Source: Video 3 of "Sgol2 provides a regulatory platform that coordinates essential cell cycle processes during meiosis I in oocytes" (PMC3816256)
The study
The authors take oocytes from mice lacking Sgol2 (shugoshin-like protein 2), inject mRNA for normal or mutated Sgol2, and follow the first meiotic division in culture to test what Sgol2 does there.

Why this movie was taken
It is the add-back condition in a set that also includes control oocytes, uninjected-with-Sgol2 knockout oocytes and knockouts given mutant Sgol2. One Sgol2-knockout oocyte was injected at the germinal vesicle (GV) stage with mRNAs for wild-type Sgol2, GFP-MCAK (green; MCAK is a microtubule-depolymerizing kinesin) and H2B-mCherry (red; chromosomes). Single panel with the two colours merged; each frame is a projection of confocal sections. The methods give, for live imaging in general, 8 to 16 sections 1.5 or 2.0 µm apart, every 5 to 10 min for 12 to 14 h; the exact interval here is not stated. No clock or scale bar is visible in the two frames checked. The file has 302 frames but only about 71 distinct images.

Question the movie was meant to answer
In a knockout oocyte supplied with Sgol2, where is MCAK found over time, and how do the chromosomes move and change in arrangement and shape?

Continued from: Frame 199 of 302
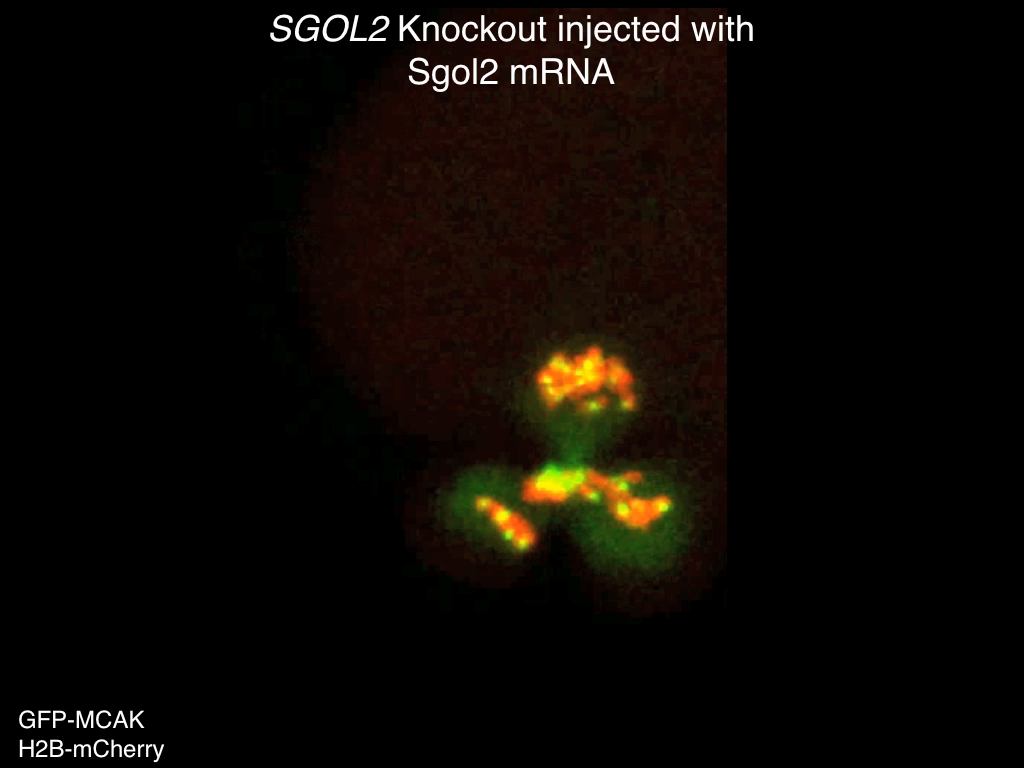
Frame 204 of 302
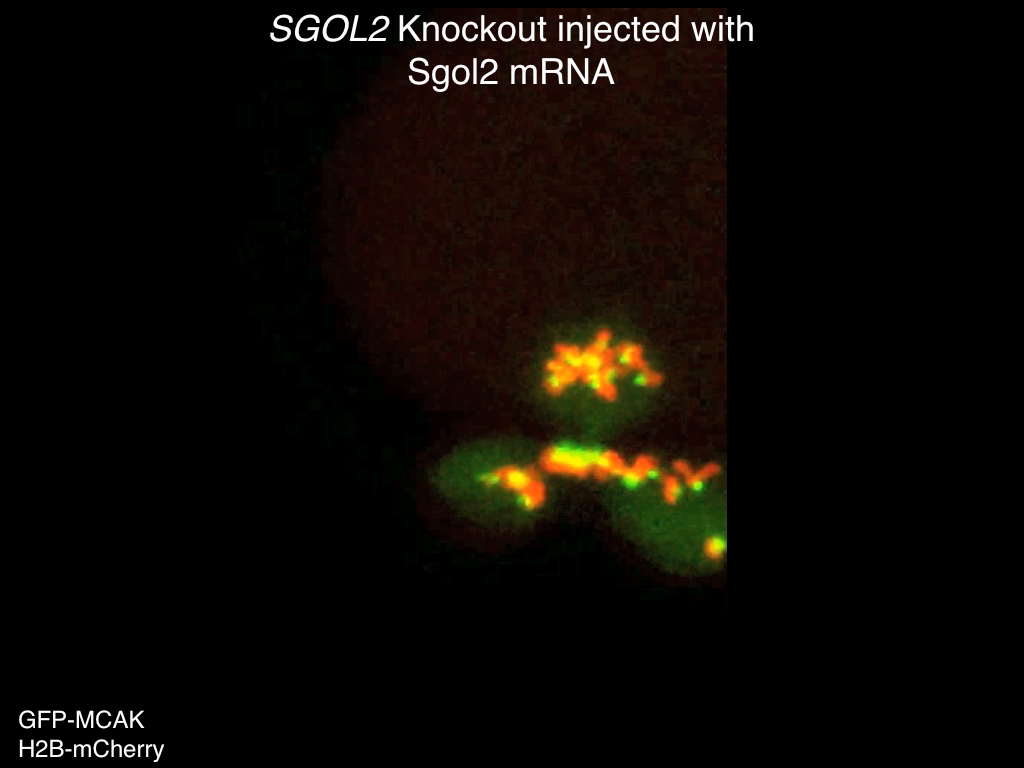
The oocyte is individualizing its chromosomes as it probably moves further into prometaphase II. Its knobbly cluster has opened into short, projecting arms, with MCAK foci within the array and at the base of an outlying body. The MCAK haze is broader and rounder around this set, while its link to the neck has faded, which may reflect the old half-spindle giving way to a new spindle.

In the polar body's larger lobe, the chain has spread into separate pieces, including a V-shaped one with an MCAK focus at its apex. Mouse chromosomes are telocentric, so a V is the shape expected of two sister chromatids joined only at their centromeres. This is the first direct hint that centromeric cohesion survived anaphase I, as restored Sgol2 should allow, though two touching chromatids could look alike. The other lobe's rod has bent and shortened. The lobes have shifted apart, and the larger is now cut off by the imaged area, so its chromosomes cannot all be followed.

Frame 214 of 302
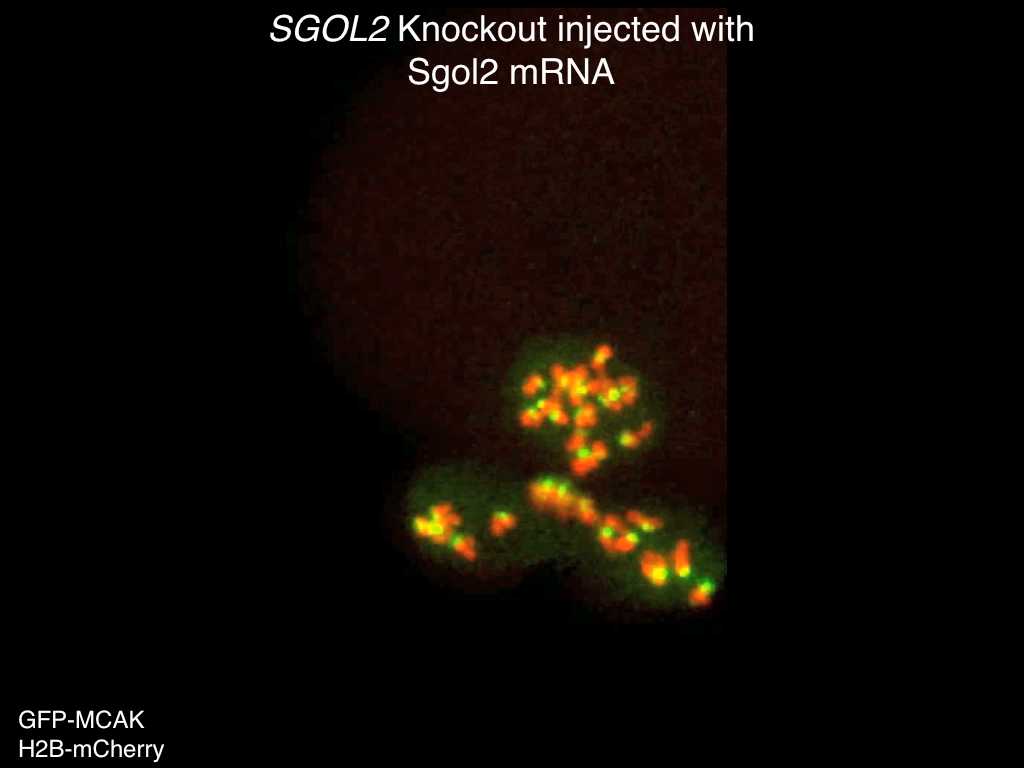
The oocyte is in prometaphase II, with chromosomes individualized but not yet aligned. Its cluster has dispersed through a rounded MCAK haze, first as a few bodies moving outward, then as many separate short chromosomes, most carrying GFP-MCAK foci. New spindle microtubules are probably spreading them, though shape and extent of any spindle remain uncertain. A group near the neck has arms around a central focus, consistent with sisters joined at centromeres, but overlapping chromosomes could look similar.

The polar body's chromosomes have also separated. The earlier V is no longer distinct; a nearby rod with MCAK at one end could be that dyad seen edge-on or with its arms together, although a single chromatid is possible. A small V-like body in the other lobe keeps cohesion plausible. Haze now appears continuous between lobes, so division is unproven. The neck signal has shrunk into foci on elongated chromatin, so I probably attributed too much of it recently to the midbody.

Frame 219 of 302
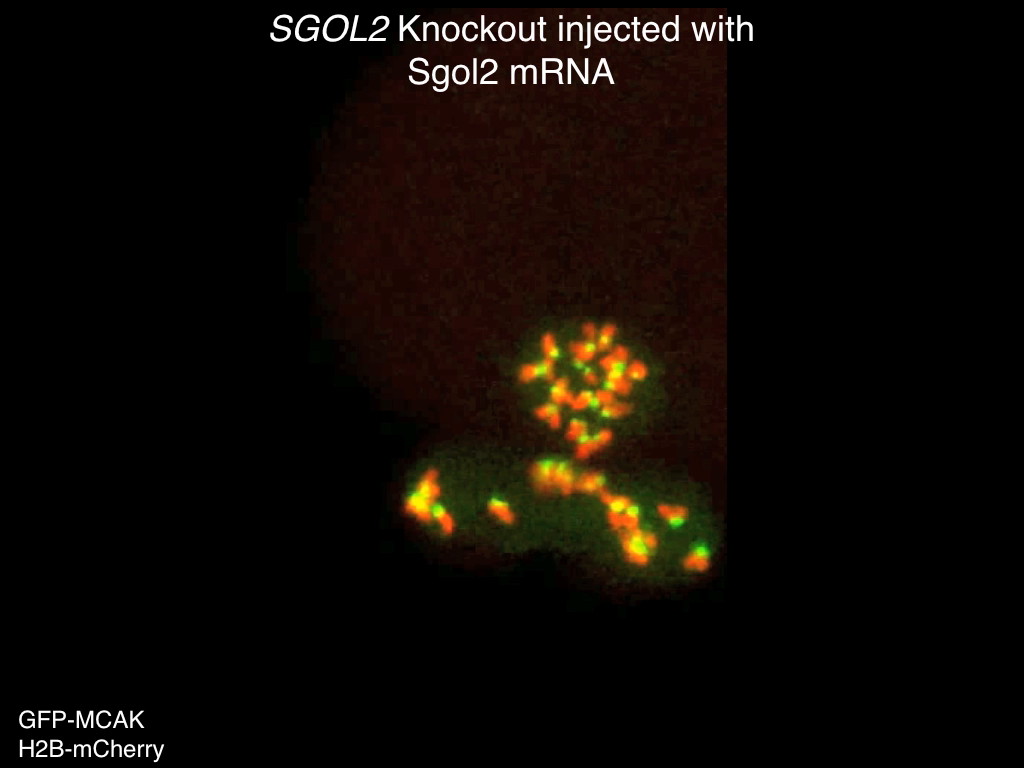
The oocyte's dyads have spread more evenly through a rounded prometaphase II array, in a single step between distinct images and without the array as a whole growing or shrinking. Bodies that stood apart at its edge are now level with the rest, and many arms point outward while GFP-MCAK foci lie toward the interior. New spindle microtubules are probably engaging centromeres and drawing them inward while the arms trail, but a plate forming and seen nearly end-on could look similar. Several chromosomes show two arms meeting near MCAK foci, which strengthens the case that sisters remain joined at centromeres, as protection by restored Sgol2 predicts. Overlap still prevents a count.

In the polar body, a compact triangular body carries MCAK at one corner, another possible dyad, while other pieces have regathered into a chain and show no alignment. Its outline is smoother and the indentation between lobes shallower, so the division I favoured earlier now looks more like reversible deformation, perhaps cortical contraction.

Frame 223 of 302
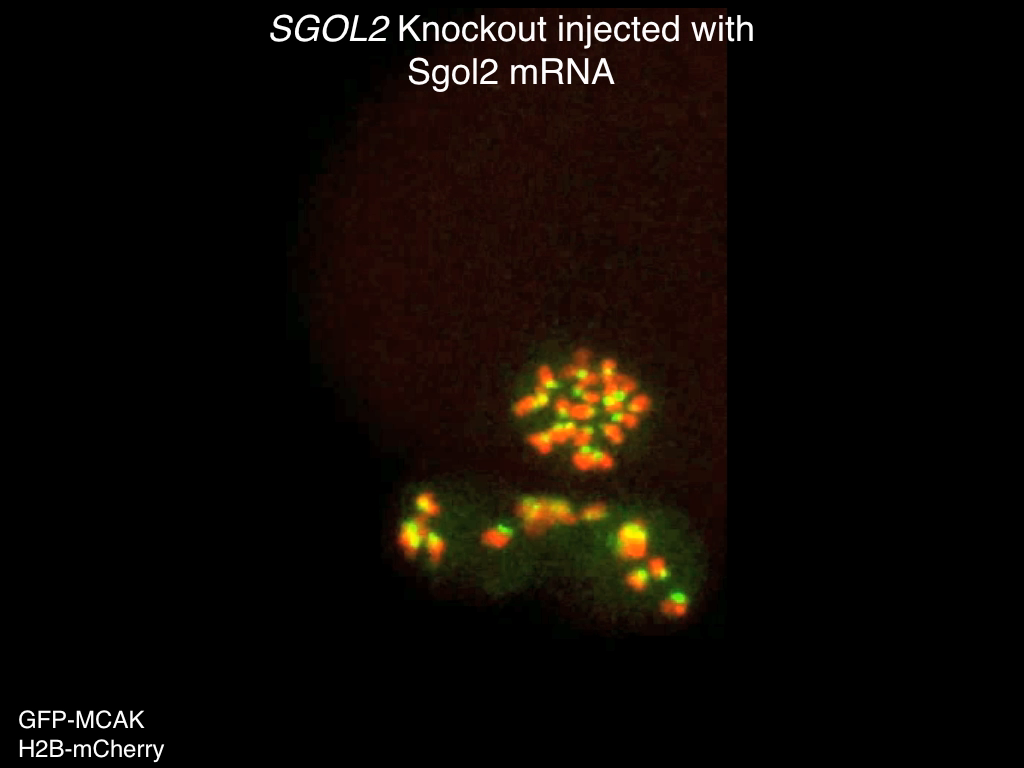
The oocyte holds its dyads in a rounded prometaphase II array, with small rearrangements inside it. The array stays about the same size, but its sparse interior now contains more chromatin, and many MCAK foci still face inward from outward-pointing arms. A spindle restraining centromeres could maintain this pattern, though a plate seen nearly end-on remains possible. At the edge nearest the polar body, a V-like group has become two stubby bodies side by side, each with its own MCAK focus. They could be sisters with resolved centromeres or two neighbouring dyads, so they are no test of cohesion.

The polar body's chromosomes move more freely: the chain breaks into separate MCAK-bearing pieces, the far cluster opens, and a lone body between them turns so its MCAK-marked end points another way. The triangular body is no longer identifiable. Another piece shows two chromatin lobes beneath one MCAK focus, a possible dyad. Nothing aligns, suggesting weak or disorganized microtubule attachment there, although cytoplasmic deformation could also carry these pieces.

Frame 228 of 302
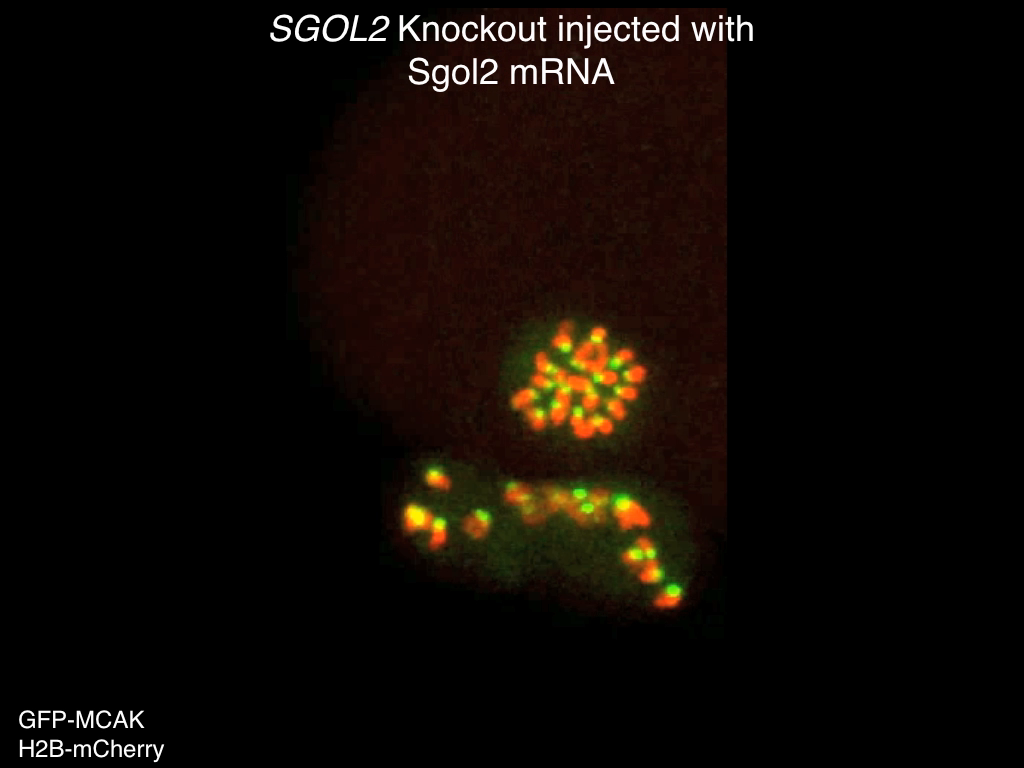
The oocyte's dyads have tightened into a rosette, still in prometaphase II. More centromeres now follow one pattern, with GFP-MCAK foci facing inward and short arms radiating outward, and the two stubby bodies near the polar body have rejoined the array. Rosettes in mitotic prometaphase form as centromeres gather around a young spindle whose microtubules push arms outward; the same may be happening here, seen roughly end-on. One chromatin ring near the far edge could be a dyad with curved arms or two overlapping chromosomes. The whole array has also shifted slightly away from the polar body, perhaps through rotation or drift.

The polar body has lost its indentation, further favouring reversible deformation over division. Its chromosomes remain scattered, with some strung along the side facing the oocyte. The large body there now tapers to one MCAK focus, a possible dyad, while two nearby foci lie close together over blurred chromatin and could be sister centromeres or neighbours. MCAK loading thus continues without alignment.

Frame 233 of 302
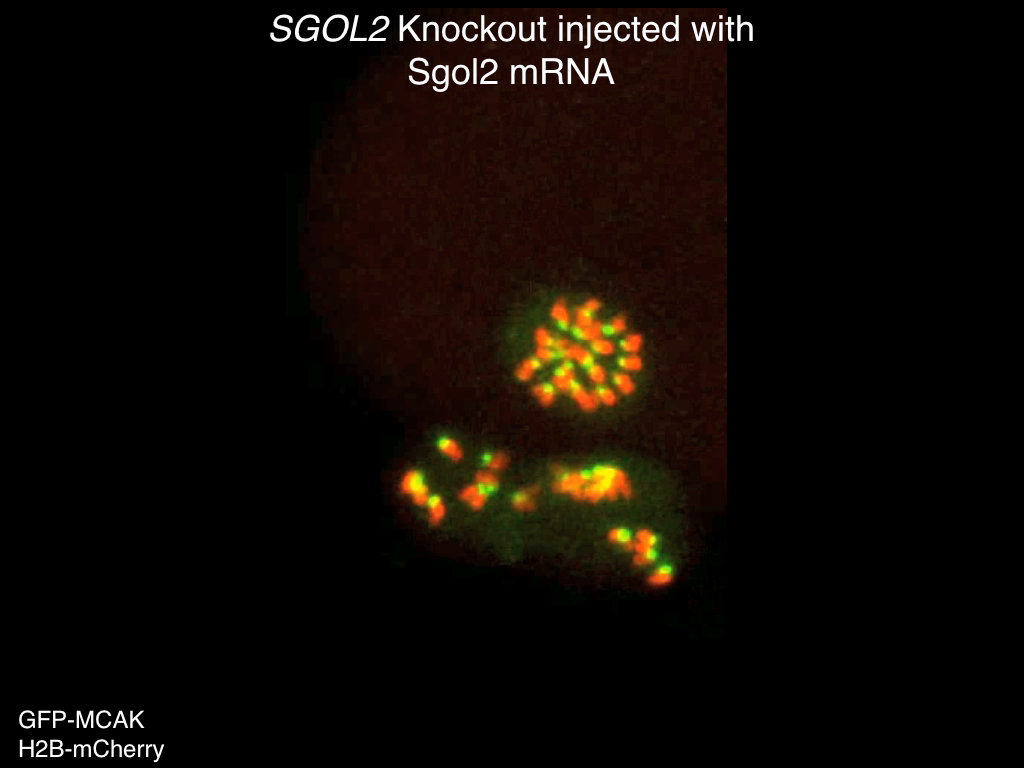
The oocyte's dyads have settled into a steadier prometaphase II rosette. Many keep the same neighbours, and GFP-MCAK foci still face inward from outward-pointing arms, as expected if new spindle microtubules now restrain the centromeres. The oocyte's array and the polar body moved together, so that shift is drift or rotation rather than chromosome transport. The chromatin ring has given way to short separate-looking bodies, which favours overlapping chromosomes over one curved dyad. A metaphase II plate seen end-on remains possible.

In the polar body, part of the strung-out chain has gathered into a compact clump that includes the tapered body, with several MCAK foci toward its oocyte-facing edge. Local microtubules might cluster these centromeres, though crowding and better focus could also brighten the clump. Elsewhere, two chromatin bodies meet at close MCAK foci, either a dyad or two touching chromosomes, and one MCAK-bearing piece has come away from the group at the opposite end. Grouping is therefore local, with no shared alignment.

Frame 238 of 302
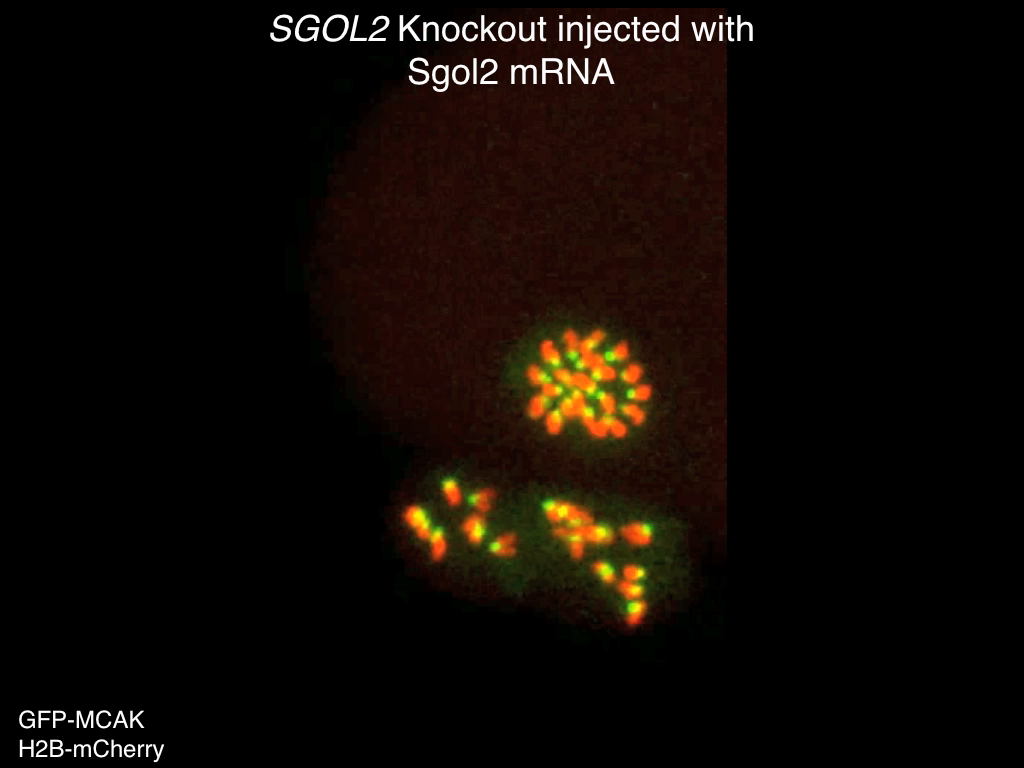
The oocyte's dyads are held in a stable prometaphase II rosette, or a metaphase II plate seen end-on. Nearly every dyad keeps its neighbours, and GFP-MCAK foci still face inward from the outer arms; the array shifts along with the polar body and turns only slightly. Its chromosomes are now spread enough for a rough count, which gives about 20 MCAK foci. That is close to one focus for each of the 20 dyads expected and well short of 40 scattered single chromatids, so most sisters probably remain paired, though overlap could hide some foci. Such persistence suggests spindle microtubules are holding the centromeres in place, with no sign of sister separation.

The polar body's compact clump has loosened into a branched chain, and a stout body with MCAK at one end now lies apart. Its clustering was therefore temporary, which weakens my suggestion that local microtubules were gathering those centromeres. A formerly blurred piece, now in better focus, shows two arms diverging from one MCAK focus, and a fainter neighbour looks similar. The two bodies that met at close foci now appear as one compact body, as a dyad turning edge-on would. Together these shapes strengthen the case that sisters stay joined at centromeres, as restored Sgol2 should allow.

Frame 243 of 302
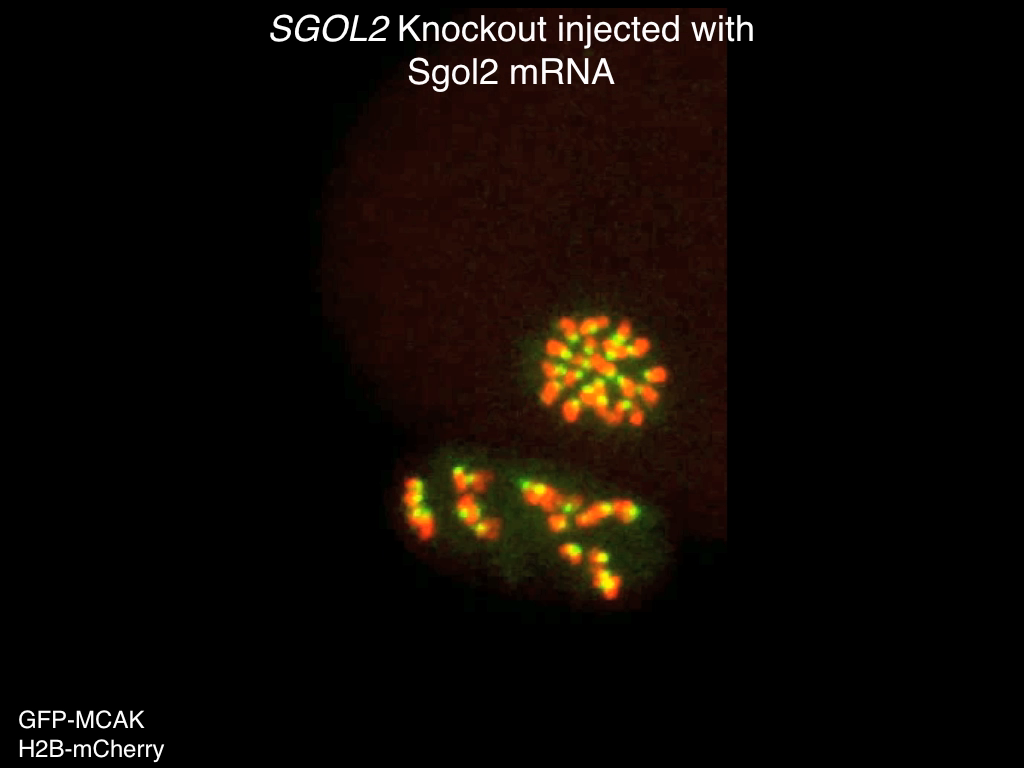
The oocyte's dyads remain held in the prometaphase II rosette, or end-on metaphase II plate, with no sister separation. The array stays about the same size and most neighbours are kept, while more GFP-MCAK foci stand out between the inner chromosomes. Slight turning or better focus could expose them, so new recruitment need not be involved.

The polar body slides and turns relative to the oocyte's array, in a single step, and its chromosomes regroup. The branched chain breaks up: one MCAK-tipped body stays, a smaller piece detaches, and another now links to the stout body that stood apart. At the opposite end, the lone MCAK-bearing rod comes up beside a faint two-armed neighbour, and the outermost group forms a tighter stack with several foci. Contacts made and lost this quickly fit weak attachment or cytoplasmic movement better than a bipolar spindle. The two-armed dyad I noted there is now less distinct, probably through turning or overlap, so this step adds no new support for sister cohesion.

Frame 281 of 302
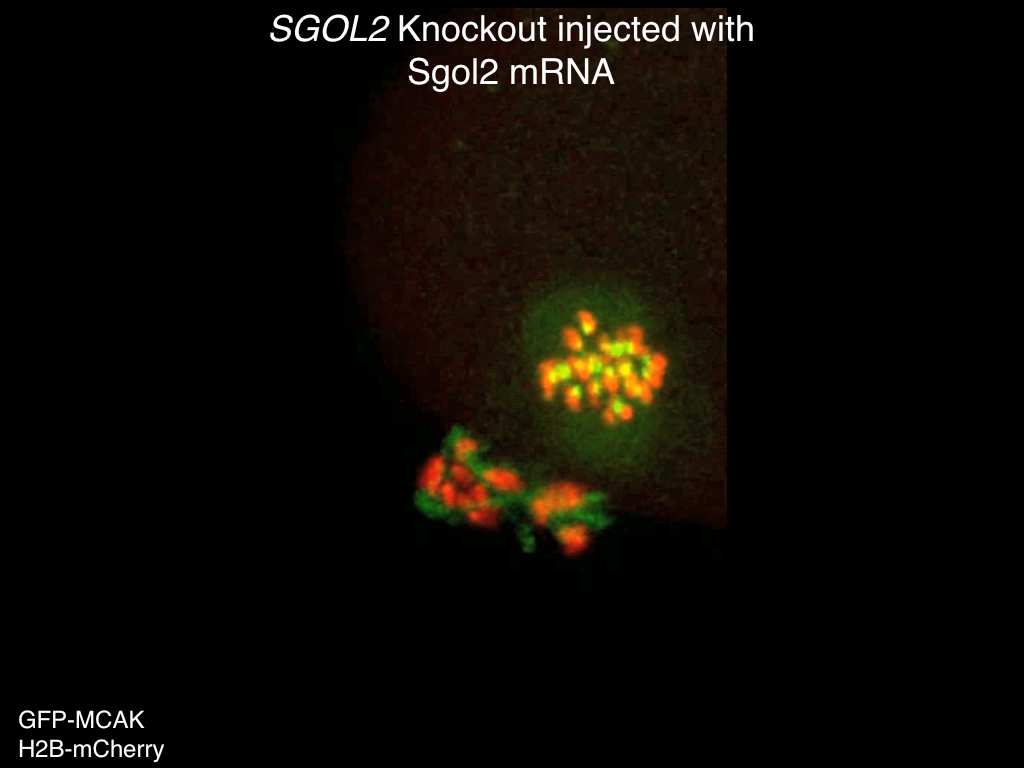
The first polar body has abruptly collapsed and probably died, while the oocyte's dyads remain on a meiosis II spindle. Between two distinct images, midway through this interval, the polar body shrinks. Its smooth GFP-MCAK haze becomes ragged clumps, and its chromosomes lose their sharp MCAK foci and crowd into swollen-looking bodies. The remnant then barely changes shape, as expected after membrane rupture and cytoplasmic coagulation. First polar bodies commonly degenerate in mouse, though imaging stress could contribute. MCAK loss here therefore probably reflects cell breakdown, unlike its release at anaphase I, and these chromosomes can no longer inform on cohesion.

In the oocyte, the rosette keeps its size until the collapse, with about 20 MCAK foci resolved, still near one per dyad. It then narrows in one direction within two steps into an uneven band and partly reopens, while GFP-MCAK haze extends on both sides. A spindle tipping from end-on toward side view and partly back would produce these changes, supporting my end-on reading, although chromosomes may also be shifting along the spindle. The haze brightens in one step together with the whole oocyte background, so new MCAK recruitment is uncertain. MCAK foci persist, and no two-set sister separation appears, consistent with maintained cohesion.

